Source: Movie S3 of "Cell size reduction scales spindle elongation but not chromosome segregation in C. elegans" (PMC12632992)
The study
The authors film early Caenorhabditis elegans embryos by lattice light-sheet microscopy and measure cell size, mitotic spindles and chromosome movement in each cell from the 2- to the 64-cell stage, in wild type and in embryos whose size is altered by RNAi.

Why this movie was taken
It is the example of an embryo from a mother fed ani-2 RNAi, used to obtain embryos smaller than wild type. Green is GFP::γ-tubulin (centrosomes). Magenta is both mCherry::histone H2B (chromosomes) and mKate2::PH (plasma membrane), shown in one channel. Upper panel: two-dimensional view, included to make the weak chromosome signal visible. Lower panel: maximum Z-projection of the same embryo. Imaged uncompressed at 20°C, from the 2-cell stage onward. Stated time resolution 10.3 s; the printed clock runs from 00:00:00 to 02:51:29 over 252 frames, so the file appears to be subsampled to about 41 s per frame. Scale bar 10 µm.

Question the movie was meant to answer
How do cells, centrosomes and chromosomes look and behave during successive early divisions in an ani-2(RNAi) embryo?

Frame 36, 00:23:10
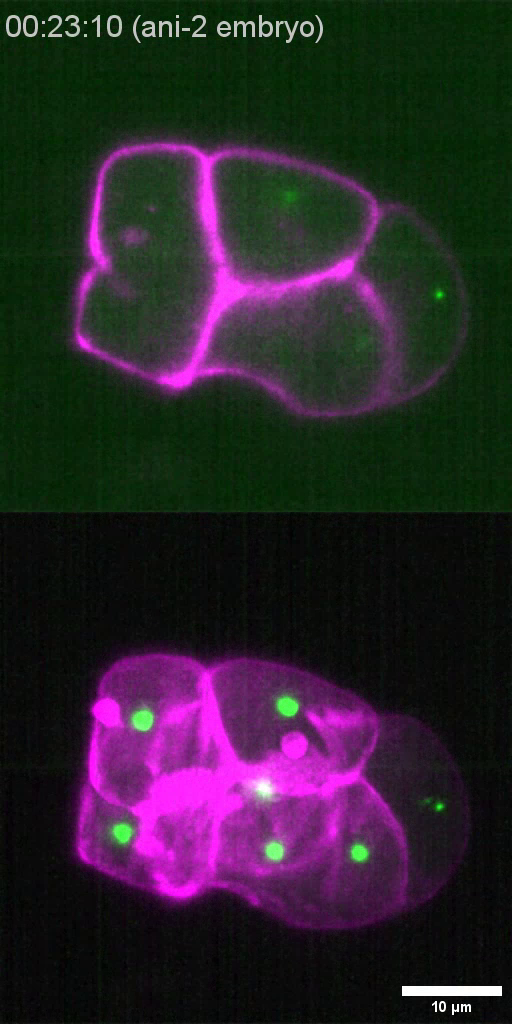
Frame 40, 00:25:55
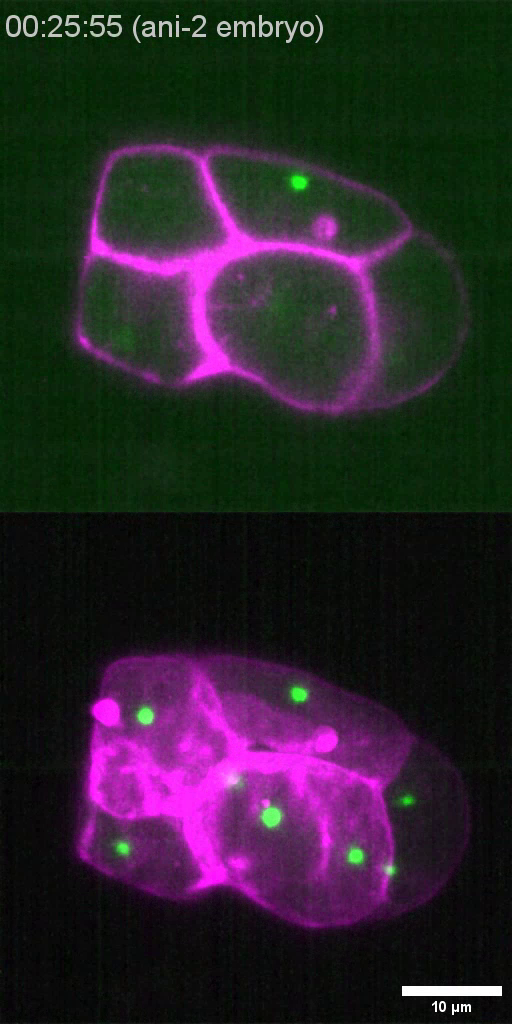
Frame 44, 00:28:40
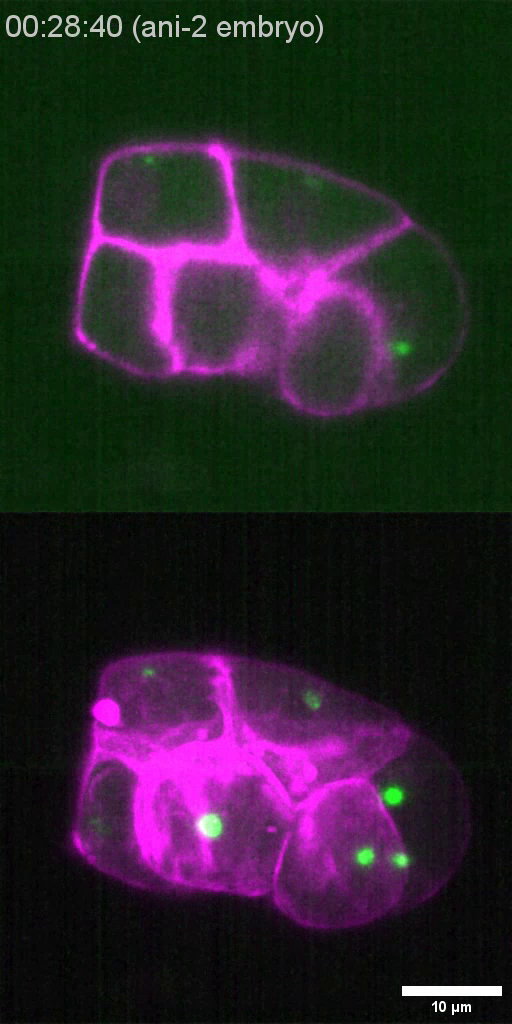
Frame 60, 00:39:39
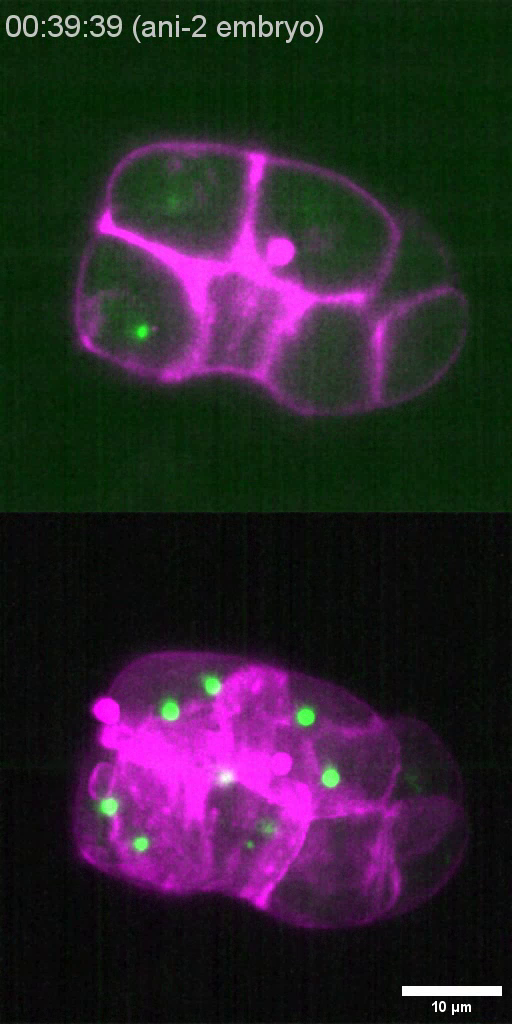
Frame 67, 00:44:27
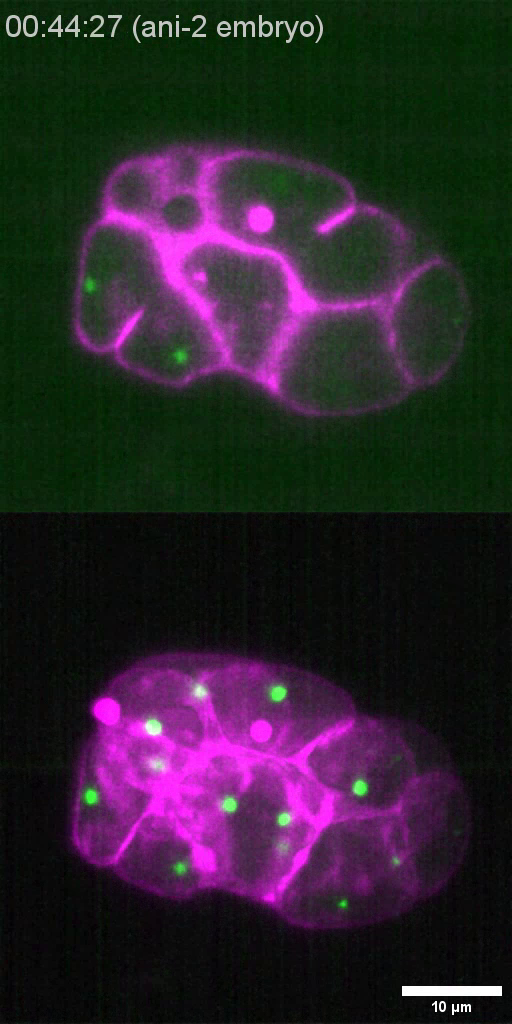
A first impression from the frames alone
The engulfed body repeatedly lies close to a spindle pole. Seen: in ABp at frame 29 the body lies about 3 µm from one γ-tubulin focus in the same section, and between the two poles in projection. At frame 36 it is again near a pole in projection. Two rounds later (frames 94-101) it lies about 3 µm from the anterior pole, and that daughter keeps it. The notes describe engulfment and inheritance but not this association. Inference: the phagosome may be drawn toward centrosomes along microtubules, probably by dynein, which would bias which daughter inherits it. In such small cells, crowding alone could also place it there. A corpse beside the spindle might also tilt or obstruct it.

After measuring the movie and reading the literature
Swallowed polar body near spindle poles: mostly chance
A small dead cell swallowed by an early worm-embryo cell sat fairly near a spindle pole in 2 of 4 cell divisions that could be tested in one image plane, never closer than chance allows, so there is no good evidence that spindle poles attract it or decide which daughter gets it.

The test that would settle this, body-to-pole distance in 3D against random placement, cannot be run on these files, which hold one section and one projection. What can be tested counts 2 mitoses leaning toward proximity and 2 against, of 4 with body and pole in one section; none of the measured percentiles falls below 9.

The body itself is real. A bright sphere about 2.4 µm wide appears in ABp at frame 27 and is followed in descendants to about frame 108. It is probably the second polar body: a blob slides inward as AB divides, and AB blastomeres normally engulf it (PMC11581207). That identity is inferred.

In the ani-2 ABp mitosis the body and upper pole share a section, at 2.7-3.6 µm in frames 29-34, so overlap in depth does not explain it. Random positions in the same outline put this at the 9th-23rd percentile, and an assumed 3D shape with both poles at the 13th-39th. Wild-type ABp is similar: 3.5-3.7 µm, 14th-19th percentile.

Two mitoses go the other way. In ani-2 frames 92-100, with both poles in section, 3.1-3.9 µm is at the 48th-87th percentile: the "3 µm" of the original note is ordinary in a cell that small. In c27d9.1, where ABa holds the body, it is 6.6-9.5 µm from the in-section pole (frames 25-29) and at least 4.9 µm from either in projection.

The middle ani-2 round, omitted by the first reader, is mixed. The body looks 2.2-3.8 µm from the lower pole at frames 55-58, depth unknown, but is at least 4.8 µm from both poles at frames 59-64, and then goes to the upper pole's daughter. This is one round, in projection, and it speaks against inheritance following the nearer pole. The wild-type second round is similarly undecidable.

The simplest account is geometry: a passive body in shrinking cells whose spindles span much of the space, perhaps with general centring in ABp. Dynein moves phagosomes elsewhere (PMC4752818), but no motor or microtubule is labelled here, and cause is untested. Step correlation with the upper pole (about 0.45, n = 14) does not separate attachment from shared motion.

Source-paper text, Figs 1-3 and the supplement, as searched, do not mention the body; Fig. 4, on theory, was not opened. Whether the ABp mitosis is special remains open; the authors' 3D stacks could answer it.

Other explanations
1. Capture by astral microtubules/dynein in the ABp mitosis. For: 2.5-4 µm in ani-2 and 3.5-3.7 µm in WT; a shift of about 2.8 µm between frames 27 and 28 to a place between the poles (about 0.07 µm/s); dynein-driven phagosome transport is known (PMC4752818). Against: percentiles not low enough; absent in c27d9.1 and ani-2 round 3; no microtubule or motor label; 41 s frames. About 0.15.
2. General centring with the spindle or cytoplasm, no pole affinity. For: edge distance 4.8-5.9 µm in ani-2 ABp and 4.5-4.6 µm in WT. Against: in later ani-2 rounds the body lies 1.1-2.5 µm from the edge. About 0.15 as the main cause; could be a contributor.
3. Depth overlap: excluded for the upper pole in frames 29-34 (same section, thickness unknown); not excluded for the lower pole in frames 28-34 or 55-58.
4. ABp's own chromatin: rejected; a sphere persists after division and beside metaphase or anaphase plates in frames 96-100.
5. Pole-biased inheritance: one informative round in one embryo (round 2), and it goes against on projected distance, with depth unverified.

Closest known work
Nearest opened: PMC11581207 (keyword passages): C. elegans second polar body, engulfed by AB blastomeres and cleared in a phagolysosome, seen with membrane and H2B reporters. Same object and lineage; the passages read give no distance to spindle poles. What is left as new is only that distance, and it is not distinguishable from chance here. PMC5087666 (opened, keyword passages): midbodies phagocytosed with stereotyped timing and asymmetric inheritance; different cargo. PMC4752818 (opened, keyword passages): dynein moves maturing phagosomes toward microtubule minus ends; supplies the mechanism, not in worm embryos or mitosis. PMC11212964 (preprint of the first) and PMC5552355 (dynein organelle transport in the zygote): listings only, not opened.

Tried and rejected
Watershed outlines leaked in most cells outside ABp; those rows were discarded and replaced by hand-drawn outlines. The single-pole null at frames 57-58 (74th and 66th percentile) ignores the out-of-section lower pole, so it is not counted as evidence against. The WT second round is also undecidable: 7.6 and 9.4 µm from the in-section pole at frames 60 and 63 (74th, 73rd percentile), but 2.1-3.6 µm in projection from the other pole at frames 56-61, depth unknown. WT third round in projection is too crowded to assign poles to cells. A null that holds the body at its observed edge depth gave 37th-90th percentile in ani-2 later frames and 17th-28th in WT ABp. Body-to-lower-pole step correlation was inconsistent (-0.33 in x, 0.35 in y). Spindle tilt or obstruction was not measured.

